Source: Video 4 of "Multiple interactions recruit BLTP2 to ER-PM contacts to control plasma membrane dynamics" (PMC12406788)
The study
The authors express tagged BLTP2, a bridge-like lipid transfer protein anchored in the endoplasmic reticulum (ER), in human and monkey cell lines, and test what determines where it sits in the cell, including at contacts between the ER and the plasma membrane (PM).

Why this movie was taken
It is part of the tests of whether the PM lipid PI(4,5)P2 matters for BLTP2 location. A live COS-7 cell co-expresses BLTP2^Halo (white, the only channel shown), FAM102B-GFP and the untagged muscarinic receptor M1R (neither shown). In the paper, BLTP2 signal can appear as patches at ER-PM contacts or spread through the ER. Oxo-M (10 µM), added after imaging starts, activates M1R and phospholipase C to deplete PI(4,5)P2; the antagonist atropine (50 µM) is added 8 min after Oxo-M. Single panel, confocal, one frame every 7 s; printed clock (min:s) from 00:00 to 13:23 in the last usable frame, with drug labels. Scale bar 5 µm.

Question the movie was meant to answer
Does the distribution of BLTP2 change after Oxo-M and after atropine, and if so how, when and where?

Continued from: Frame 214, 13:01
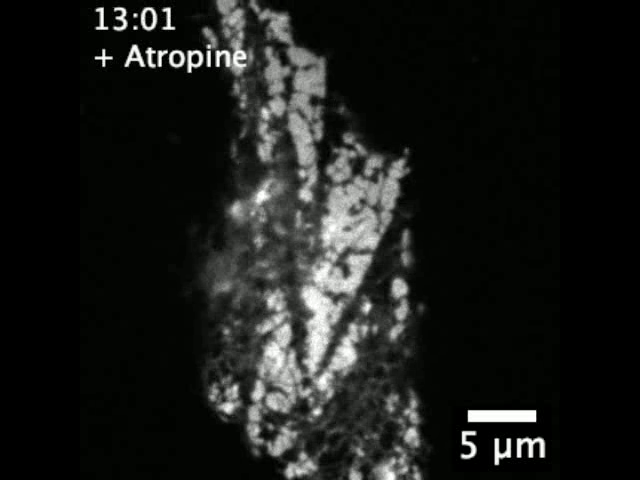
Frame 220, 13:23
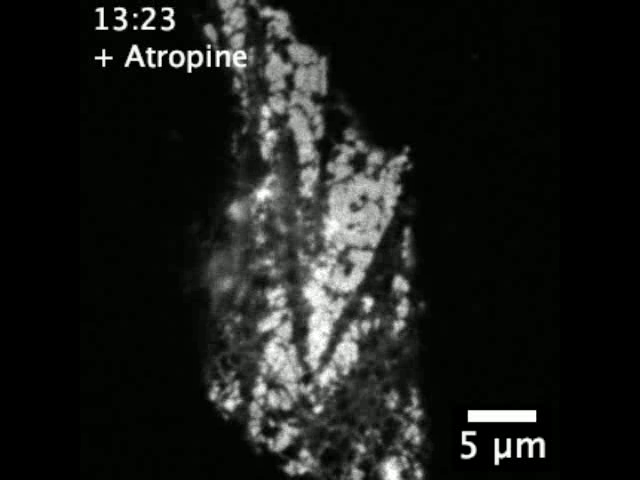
BLTP2 ends the movie still strongly held at the re-formed contacts, and the right-hand patch is now consolidating. Its long, irregular gaps shrink between 13:08 and 13:15, leaving an almost continuous plate around a curved hole and a few pinholes. The seam facing the central patch fills partly in its middle but stays dark at its outer end, so the two patches end the movie close together but not fused. The oblique patch's lower spots also link more closely with its main block, while the base of the smaller left patch breaks into lumps. The two straight edges along the oblique lane stay apart, so that lane remains the firmest limit on contact growth.

About 8 min after the atropine label, loss and return together show that BLTP2 recruitment is reversible with receptor activity. The contacts have more than recovered in area, and the interior of the lower right is mesh as it was at rest. This fits dependence on PI(4,5)P2, perhaps through FAM102B, but neither is shown. Calcium or protein kinase C signalling downstream of M1R could contribute: another ER-anchored lipid transfer protein, TMEM24, leaves the PM in response to calcium and diacylglycerol [PMC8729788].

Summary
BLTP2 is held in the ER at one end. It gathers at ER-PM contacts only while something on the PM retains its far end, and otherwise it spreads through the continuous ER. At rest (00:00-01:05), this cell's BLTP2 sat mainly in sharp-edged, perforated patches, presumed contacts separated by dark lanes. The Oxo-M label appears at 01:05, and by 01:13 small and large patches were dimming together. Bright contact area halved within about 35 s and was mostly gone by 02:18-02:26, while the haze and mesh first rose by about a tenth. By about 03:17 BLTP2 lay in a tubular mesh that still reached the cell margins, so it had redistributed without ER collapse. The atropine label appears at 05:06. Sites began to regain BLTP2 over their surroundings from about 06:05-06:12, and beads along the old lanes enlarged and fused. Contact area regained half its resting value about 2.5 min after the atropine label, matched it by 09:44, and levelled off about 30% above it from 11:40-12:31, while seams kept opening and closing. Total signal in the section fell by about a third and then ended above its start, so bleaching does not explain the loss; much BLTP2 probably left for, and came back from, ER outside the imaged layer, although focus may add to this. The whole course fits phospholipase C removing PI(4,5)P2 and lipid kinases rebuilding it after receptor block, but neither step was imaged.

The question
Yes. BLTP2 leaves its patches across the cell within about a minute of the Oxo-M label and returns to largely the same places after atropine, visibly by 06:26-07:25 and strongly by 09:00. Compare 00:00, 04:08, 09:00 and 13:23. The movie clearly answers when and where for this one cell. The companion movie with FAM102A (Video 3) shows the same loss and return, with a less complete loss. Mechanism is answered only partly: PI(4,5)P2, FAM102B and the PM are not shown, and calcium or protein kinase C could contribute, as for the ER-anchored TMEM24 [PMC8729788]. The printed labels are about 4 min apart, in both movies, not the stated 8. If 8 min is right, the clock or the label placement is off, and the durations given here need caution.

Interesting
1. Contacts re-form beside the same lanes; the gap between the central and oblique patches returns within about half a micrometre of its old position. A lasting cortical structure, perhaps actin bundles or adhesions, may limit ER attachment. I am confident of the pattern, not the cause. Label actin and paxillin, then repeat after latrunculin.

2. Contacts return as beads that fuse, and recovery overshoots: brightness within contacts levels off near its resting value while area passes it. The right-hand patch ends as a more continuous plate (13:23) than the perforated network at 00:00. Tethers may zip ER onto the PM and flatten it, or PI(4,5)P2 may overshoot. I am fairly sure of the change and unsure of the cause. Image an ER marker and a PI(4,5)P2 sensor by TIRF, with electron microscopy at fixed times.

3. Patches differ in timing, and the order of loss does not simply predict the order of return. The oblique patch lost half its extra signal last, about 65 s after the Oxo-M label against roughly 20-50 s elsewhere. The lower right margin and upper elongated patch regained half first, and the right-hand patch last, yet the right-hand patch ended about 20% brighter than it began. Local adaptor amount, lipid supply or ER availability could differ. My confidence is low, from one cell and with focus changes. Track FAM102B and the lipid sensor per patch over repeated drug cycles.

